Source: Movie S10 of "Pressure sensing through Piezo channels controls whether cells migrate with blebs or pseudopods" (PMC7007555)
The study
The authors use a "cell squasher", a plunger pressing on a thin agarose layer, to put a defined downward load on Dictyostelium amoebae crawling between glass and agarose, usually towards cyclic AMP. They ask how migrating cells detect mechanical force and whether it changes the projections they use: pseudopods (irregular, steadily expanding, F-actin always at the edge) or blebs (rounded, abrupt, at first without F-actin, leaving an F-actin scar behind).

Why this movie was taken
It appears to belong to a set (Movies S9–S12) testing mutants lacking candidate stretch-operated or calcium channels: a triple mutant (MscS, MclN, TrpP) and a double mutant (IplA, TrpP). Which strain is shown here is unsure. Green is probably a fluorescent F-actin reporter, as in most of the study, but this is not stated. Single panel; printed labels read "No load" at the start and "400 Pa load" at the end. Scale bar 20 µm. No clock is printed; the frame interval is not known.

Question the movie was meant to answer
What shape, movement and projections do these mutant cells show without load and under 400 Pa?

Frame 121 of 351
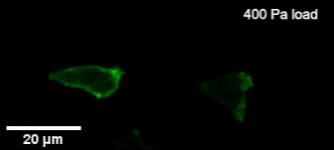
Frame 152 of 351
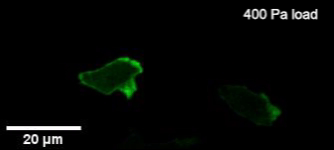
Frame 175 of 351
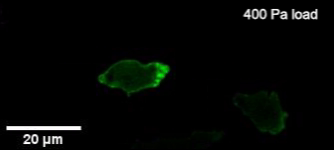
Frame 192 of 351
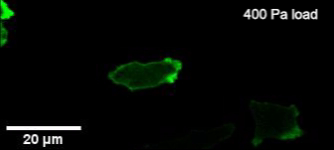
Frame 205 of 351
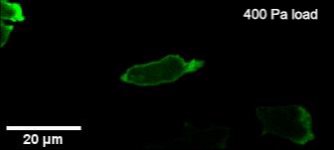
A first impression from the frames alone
A bleb-like filling of the notch becomes the starting place of the winning pseudopod. At about frame 155 the concave gap between two F-actin-rich projections fills in one frame with a thin-rimmed space over the old edge. F-actin patches then fill the rim, and a ruffled, actin-packed projection grows there while both earlier rivals shrink. Blebs and pseudopods are usually treated as alternatives. Here one seems to hand over to the other, and the competition is settled by a third site. Concave curvature favouring blebs is known from other work; a bleb seeding a pseudopod is inference from essentially one clear event.

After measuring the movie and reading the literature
Gap between two lobes fills with actin
The dent between two actin-rich lobes at one amoeba's front does fill in, but over about five frames and with actin at its edge almost at once, so it looks more like ordinary pseudopod spreading than a bleb turning into a pseudopod, although no membrane label was there to prove it.

What cannot be tested comes first: with only an F-actin label and an unreliable clock, neither the force filling the notch nor a very brief actin-free phase can be seen. This is one event in one cell.

The cell is a triple channel mutant carrying LifeAct-GFP. At frames 148-153 two bright lobes flank a dent. The dent fills, a bright rim forms ahead of the old edge, and both older patches fade. Area and focus are steady throughout, so the sequence is real.

Its reading as a bleb is not supported. The edge advances 3, 4, 4, 2, 2 and 1 pixels in successive frames, whereas the paper says blebs are typically fully expanded in one frame. The notch edge already held about three times the cytoplasmic signal, and the new rim matched it one frame after the first advance. In clear S9 blebs only 3 of 59 advances start at 1.6 times cytoplasm or more, and none at 2.4; the notch fill starts at 1.6, then 3.2, 2.4 and 2.5.

Some measurements go the other way. The first new area was dimmer than 83% of this cell's fast advances, the second step was its fastest percentile and as large as an S9 bleb step, and a decaying old-edge line was left behind. The same cell without load starts advances at 1.29, near the S9 bleb value of 1.22, so onset brightness alone does not separate the two modes. The S9 scale is assumed. At the captioned 2 frames/s the cell would crawl several times faster than published, so the true interval is probably longer.

The claim that the notch wins fares worse. Notch rows stall for eight frames while the front continuous with the earlier upper tip moves on. None of 6 concave-start episodes held the leading tip ten frames later and 1 of 6 did at fifteen, against 11 and 10 of 18 other starts.

S12 shows one loosely similar sequence, without a notch. The source paper's text, supplement and Figs 1, 2, 3, 5 and S6 do not describe the event; its loaded Piezo-null cells have similar actin-packed fronts. Rival pseudopods from a split, one surviving, are described in PMC2668753. Tyson 2014 could not be read.

I judge this merging and turnover of pseudopod lobes at about 65%, with bleb handover a weaker alternative. A membrane dye with SCAR/WAVE at a known fast rate would decide.

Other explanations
1. A small bleb fills the notch at 154 and is at once taken over by actin (about 25%). For: fast step, dim first area, gap, decaying old-edge line, concave site. Against: old edge actin-rich beforehand; rim equals it one frame later; expansion continues at high actin for four more frames; the notch then stalls.
2. Out-of-plane ruffle or overlapping lobes seen as a line and gap (about 9%). For: thin optical section, ruffled front. Against: stable area and focus; not directly testable in one plane.
3. Compression or stage artefact (about 1%). Against: progressive over frames, no jump in 152-175.

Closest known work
Nearest opened: PMC2668753 (passages): Dictyostelium Y-shaped splits with one branch retracted and one surviving; ruffles at a pseudopod's base become the new pseudopod; pseudopod-body junctions are often concave. Same: rival lobes and takeover. Left as new: only the filling of the gap itself, in one event.
PMC5800805 (passages): cells mix pseudopods and blebs; blebs contain some Arp2/3 after forming (citing Tyson 2014). Differs: no handover in the passages read.
PMC3989058 (passages): review, blebs with or instead of lamellipodia. Differs: no same-site conversion in the passages read.
PMC7007555 (source, opened).
Not opened: PMC4136620 (Tyson 2014, How blebs and pseudopods cooperate; unavailable), the likeliest prior report; PMC12088397 (abstract only), pseudopods compete for a finite actin pool.

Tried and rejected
Single-frame filling: rejected by edge tracking. Notch as winner: notch rows stall; 0 of 6 concave starts lead at +10, 1 of 6 at +15; small numbers, and concave sites are set back from the tip by definition.
Concavity: concave fraction of advances against a random-edge expectation is 0.34 v 0.26 (loaded), 0.27 v 0.38 (unloaded), 0.52 v 0.37 (S9 blebs): a slight excess under load, not tested for significance.
Low-onset-then-bright counts (S10 8 of 9, S12 3 of 3, S9 3 of 54, S11 4 of 16) could be read for handover, but bright neighbouring edges contaminate them and advances are not independent; not used as evidence.
Onset brightness as sole test: rejected, unloaded cell (1.29x) overlaps S9 blebs (1.22x). S5: missing values.

